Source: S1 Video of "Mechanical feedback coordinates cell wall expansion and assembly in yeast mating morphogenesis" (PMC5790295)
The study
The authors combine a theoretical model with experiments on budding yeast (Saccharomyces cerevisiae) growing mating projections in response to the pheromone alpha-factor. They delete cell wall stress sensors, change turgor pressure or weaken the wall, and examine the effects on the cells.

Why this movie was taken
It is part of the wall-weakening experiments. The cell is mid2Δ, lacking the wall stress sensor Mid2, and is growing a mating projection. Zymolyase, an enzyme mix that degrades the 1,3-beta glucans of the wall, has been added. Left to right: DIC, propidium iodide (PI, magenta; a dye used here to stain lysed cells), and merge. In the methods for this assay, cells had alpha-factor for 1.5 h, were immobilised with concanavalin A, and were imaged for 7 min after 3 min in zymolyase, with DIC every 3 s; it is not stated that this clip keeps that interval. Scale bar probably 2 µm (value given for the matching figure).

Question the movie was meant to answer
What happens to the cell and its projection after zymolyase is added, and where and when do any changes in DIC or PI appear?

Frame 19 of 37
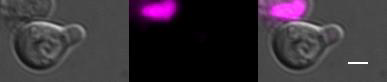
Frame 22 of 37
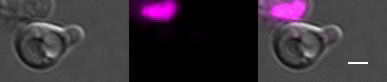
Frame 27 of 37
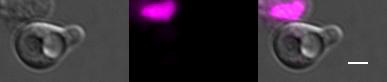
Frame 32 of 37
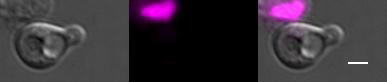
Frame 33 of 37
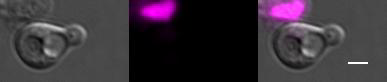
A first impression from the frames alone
Failure in two steps: a small leak that stops, then a burst 15 frames later. Seen: at frame 19 the cell abruptly shrinks, its interior coarsens and a barely detectable PI signal appears in the projection. Shrinkage is mostly over by frame 21 and PI stops rising by about frame 24. The cell then stays quiet until the projection swells (about frames 29-33) and PI becomes strong at frame 34. Known: an open, pressurised breach should keep leaking and keep admitting PI. Inference: the first membrane lesion closed or nearly closed (membrane resealing, plugging by an organelle, or pressure falling below the level that held the pore open), so lysis by wall weakening need not be a single event. A PI-only lysis score would time this cell about 15 frames later than DIC does.

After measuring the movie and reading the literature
Wall-weakened yeast leaks briefly, pauses, then bursts
In the one cell filmed, a yeast cell whose wall is being digested suddenly shrinks and lets in a trace of dye, shows no further dye gain for about ten frames, then swells again at its mating projection and bursts there.

This rests on one cell, 1 of 1 that could be scored, with no control movie. The decisive tests could not be run: other cells, no zymolyase, a cytosolic protein, or a second dye during the pause.

The source paper presents this movie as a single piercing of the projection tip followed by lysis. The frames show two events. For 18 frames the cell enlarges slightly and excludes propidium iodide (PI). At frame 19 it contracts; area falls 7-8%, nearly all by frame 21, and independent edge tracking agrees. The interior coarsens and a large body, probably the vacuole, becomes visible. In the same frame faint PI appears in the projection, peaks at frame 20 and is gone by 24. PI in the cell body rises from 20 to 24, then stays flat to 33. The neighbour's DIC is stable. The plateau is not dye saturation, and bleaching is too slow to hide continued entry at the first rate.

From frames 30-31 the projection edge moves outward again while the body edge does not. At frame 34 PI floods the tip, and by 35 the contents are expelled.

The best reading is a small breach, probably in the projection, that let out pressure and small solutes, admitted a little dye, then closed or nearly closed. I put this at 0.55. What is seen is the two steps, the plateau and the re-swelling. That a hole formed, where exactly, that it closed and how are inferred. Several measurements limit the case: PI is quantised near a clipped floor; re-swelling is partial, its size depends on threshold and several directions were too noisy; the phase estimate of retained mass misbehaves at frame 34. A pore passing too little dye to see remains possible.

Fig 2G jumps from a cell like frames 16-18 to one matching frame 35, omitting the intermediate state. Fig 1 has no zymolyase data, and Fig S1C models piercing as one thinning event. Which event counted as piercing in Fig 2H is not stated in the passages read.

The nearest report is of yeast mating mutants that shrink and re-swell, attributed to transient wall gaps. Shocked E. coli can also leak partly and stop, and yeast resealing after detergent is reported. What is left as new is the whole sequence of leak, pause, re-inflation and burst in one wall-digested mating cell. It needs repeating.

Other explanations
1. Pore persists but passes too little PI to see. For: clipped video, faint PI. Against: no rise above one quantisation step over ten frames after a rise of 12 levels in five, and the projection re-swells. Untested with a second dye. About 0.25.

2. Passive plugging by an organelle or coagulated cytoplasm. Same pixels as resealing, so counted within closure. The vacuole-like body lies next to the neck, which does not prove plugging.

3. Regulated solute loss through channels, or an osmotic change, without a hole. For: shrinkage without obvious loss of contents. Against: PI appears in the same frame in the projection. No live neighbour to test a medium change. About 0.1.

4. Artefact of focus, codec or a cut. Against: neighbour stable, change continues over frames 19-24, two panels agree, frames differ. A time jump between 18 and 19 cannot be excluded but would not make the plateau. Below 0.05.

5. Body PI is light from the bright neighbour. It may add to the top blocks. Against: a second, lower body site from frame 23 and a distant projection signal. Unsaturated neighbour pixels rise only about 3% around frames 19-21 (110.6 to 113.7). About 0.05.

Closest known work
Nearest: PMC12363806 (opened, passages). In fig2-delta budding yeast mating pairs, some cells shrink and re-swell; the authors suggest partial loss of cytoplasm through transient wall gaps. Same: yeast, mating site, transient breach inferred. Differs: mating pairs, no zymolyase or PI, no later burst of the same cell described in the passages read.

PMC3869158 (opened): shocked E. coli lacking mechanosensitive channels; 5 of 14 lost GFP quickly then stopped, read as a resealing rupture. Differs: bacterium, osmotic shock, GFP loss.

PMC10950784 (opened, passages): SDS-treated budding yeast admit DAPI in 9.8% of cells, 74.5% with EGTA, taken as calcium-dependent resealing. Differs: detergent, population counts.

PMC12975127 (opened, passages) and PMC13564130 (opened, passages): laser wounds and repair proteins in budding yeast; strong damage gives immediate lysis. No staged lysis in passages read.

PMC8372035 (opened, passages): beta-lactam-treated E. coli bulge, swell for minutes, then lyse; no transient leak described in passages read.

PMC10274794 (opened, passages): turgor background. PMC13321839 (abstract only): Aspergillus tip lysis with echinocandins.

Left as new: leak, pause, re-inflation and burst in one wall-digested mating cell.

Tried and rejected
Focus change or drift at frame 19: rejected. Frozen frames: rejected, though chroma is coarsely quantised. Saturation: rejected. Bleaching balancing entry: rejected using unsaturated neighbour pixels. Simple transfer of projection PI to the body: insufficient, since the body gains more than the projection loses. Straight tip profile: unusable, peak finding failed; edge matching at -60 to 40 degrees was also noisy, so re-swelling rests on the upper edge and mask areas. Swelling from frame 29: not seen clearly before 30-31. Constant total area during re-swelling: true at three settings, but it rises about 2% at the most permissive (3547 to 3612), so it is not used as evidence. DIC phase integral: streaked, not physical at frame 34, kept only as weak evidence. Literature search covered titles and abstracts of the open collection only.

